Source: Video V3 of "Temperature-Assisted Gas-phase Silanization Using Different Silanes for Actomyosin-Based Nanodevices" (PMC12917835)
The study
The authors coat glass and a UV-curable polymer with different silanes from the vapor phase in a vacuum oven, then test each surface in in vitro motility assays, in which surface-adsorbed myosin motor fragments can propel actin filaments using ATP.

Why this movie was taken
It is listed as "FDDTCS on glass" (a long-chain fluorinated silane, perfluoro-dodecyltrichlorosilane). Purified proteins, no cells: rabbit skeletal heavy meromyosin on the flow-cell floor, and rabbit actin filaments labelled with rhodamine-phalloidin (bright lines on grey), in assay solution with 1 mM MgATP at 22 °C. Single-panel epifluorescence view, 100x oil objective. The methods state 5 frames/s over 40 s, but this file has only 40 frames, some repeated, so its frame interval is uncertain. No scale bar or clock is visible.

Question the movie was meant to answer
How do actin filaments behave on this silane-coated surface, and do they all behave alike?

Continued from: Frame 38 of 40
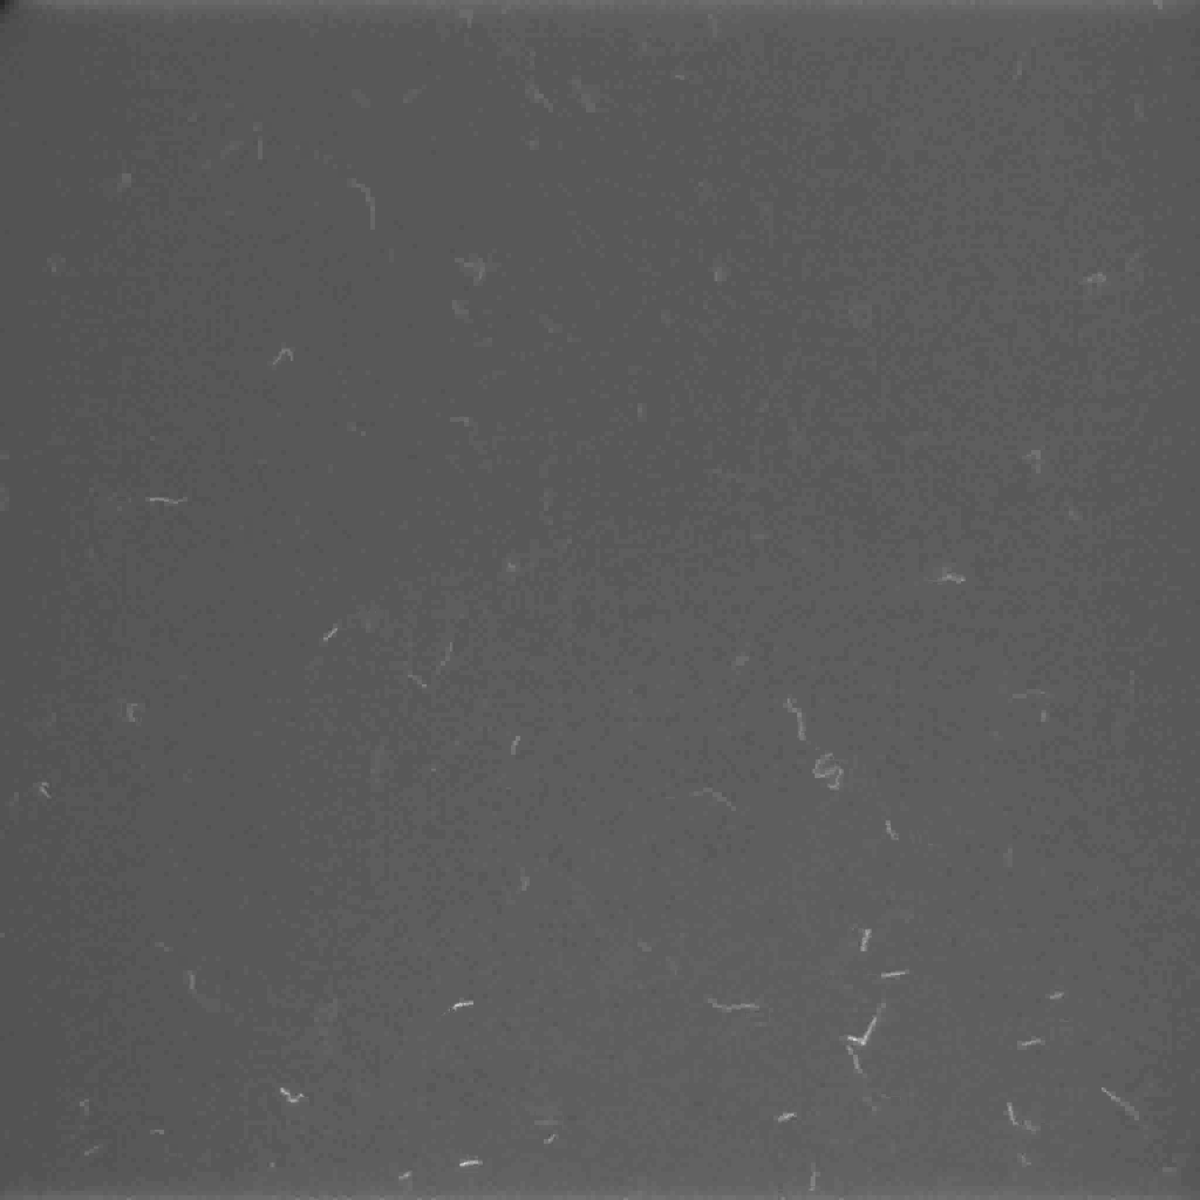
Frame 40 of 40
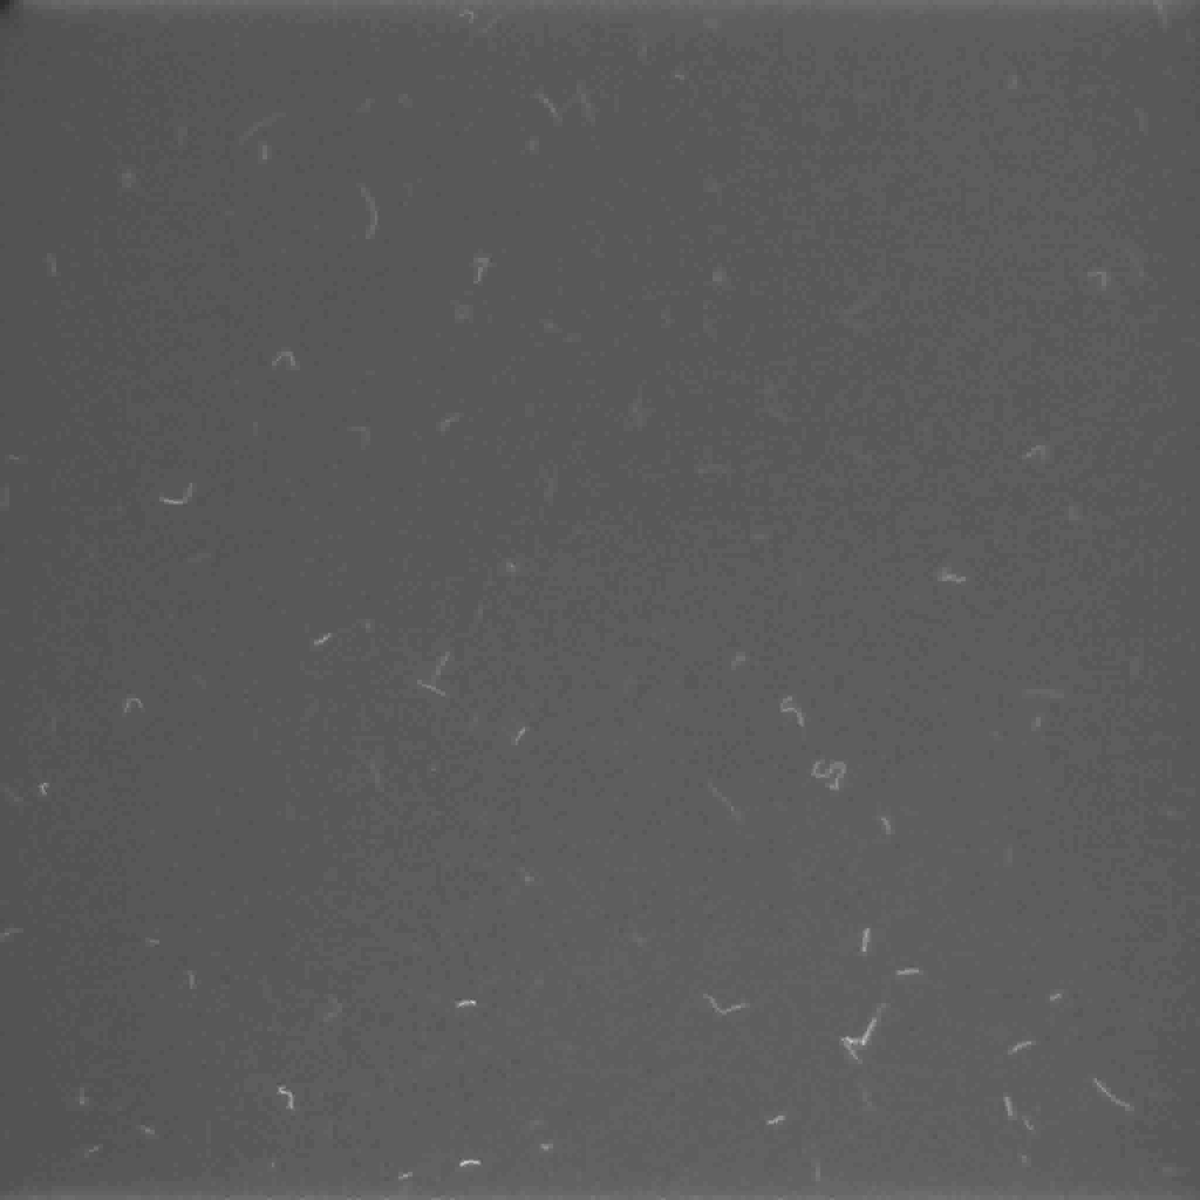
Active heads and resistant holds still act side by side as the movie ends. The filament that crossed the longest one keeps drawing up its rear, but its upper front curls instead of advancing, so the escape I described may have ended in a new catch or a sharp turn. The longest filament stays folded in its S. In the lower field, the recently extended filament kinks into a V as one end draws in and the other barely shifts, consistent with a caught front.

Elsewhere, a filament turns its front upward while its rear follows, a rod near the bright rod glides on, and the filament at that fixed rod's foot draws up against it. Fainter shapes are less certain because the last frame is less compressed.

Overall, filaments do not behave alike: this fluorosilane surface supports motility, but with frequent pinning, probably by inactive heads. Testing whether the silane causes it requires the other surfaces.

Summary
Heavy meromyosin heads, fixed to the fluorosilane-treated glass, bind actin, stroke and release it when ATP binds, so each filament slides along its own axis. Sliding in differing directions was clear by frame 3, and the field itself does not drift, which rules out flow or stage movement. Heads adsorbed in a damaged state probably hold some filaments, while working heads behind the hold keep pushing and buckle them.

The longest filament shows this best. Its lower tip stayed put in all 40 frames while its upper arm folded up by frame 9, and it ended as a compact S. A neighbour reached it by frame 16, was emerging beyond it by about frame 24 and was clear from about frame 35. Across the field, a filament looped on itself opened over frames 15 to 17, was gliding by frame 21 and had turned its front by frame 40. Many other rods glided freely, and the bright rod never moved. No successive frames are identical, but the frame interval and scale are uncertain, so I give frame numbers and no speeds.

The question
Filaments do not all behave alike. Some glide along smooth paths, some are held and buckle, some switch between the two, and at least one stays fixed throughout. Sliding is clear from frames 1 to 3. Buckling against a hold is clearest in frames 1, 4, 9 and 40, and release in frames 10 to 11, 15 to 21 and 37. The bright rod is fixed in every frame.

The movie answers the behavioural question clearly, but the cause only partly. Of 112 filaments detected in frame 1, 47 positions (about 42%) were still mostly covered by actin at frame 15. This is a rough guide to holding, not a stationary fraction, because a filament sliding through its own path or another arriving also counts. Later compression can freeze faint filaments. Heads are not visible, so inactive motor is an inference; ATP-insensitive heads are known to obstruct sliding, and removing or blocking them raises the motile fraction (PMC6494787). A very hydrophobic surface might add to them by unfolding heads that touch it (PMC3413815). However, filaments also fold up in place on another surface in this study's first movie, so holding is not unique to this coating. Whether it is commoner here needs matched recordings.

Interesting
1. *Some holds release, others last.* The looped filament glided off after many frames, and a clustered rod's tight hook straightened within one frame (36 to 37). By contrast, the longest filament and one near the lower edge kept the same fixed tip, the latter from about frame 14 to the end, although their rears kept folding and unfolding. Pulling by working heads may break holds. Release is fairly certain; the mechanism is a guess. Test: measure hold lifetimes while varying head density and ATP, and after blocking ATP-insensitive heads with unlabelled actin, since spinning them down with actin can itself alter sliding speed (PMC6494787).

2. *Pinned filaments do not always block traffic.* One filament crossed the held longest filament (frames 16 to 35), but a short rod stopped beside the foot of the bright rod, swung over against it at frame 37 and stayed there. Crossing is likely, since the brightness of both filaments is conserved through the overlap; blocking is uncertain from one case, since a nearby hold could explain it. Test: two-colour actin and many scored encounters.

3. *The bright rod stays straight.* It neither slides nor buckles and keeps a dim extension, perhaps because it is held along its length or overlaps a second filament. Immobility is certain; the cause is unknown. Test: compare intensity per length with single filaments, then wash it off and see whether new filaments stick there.

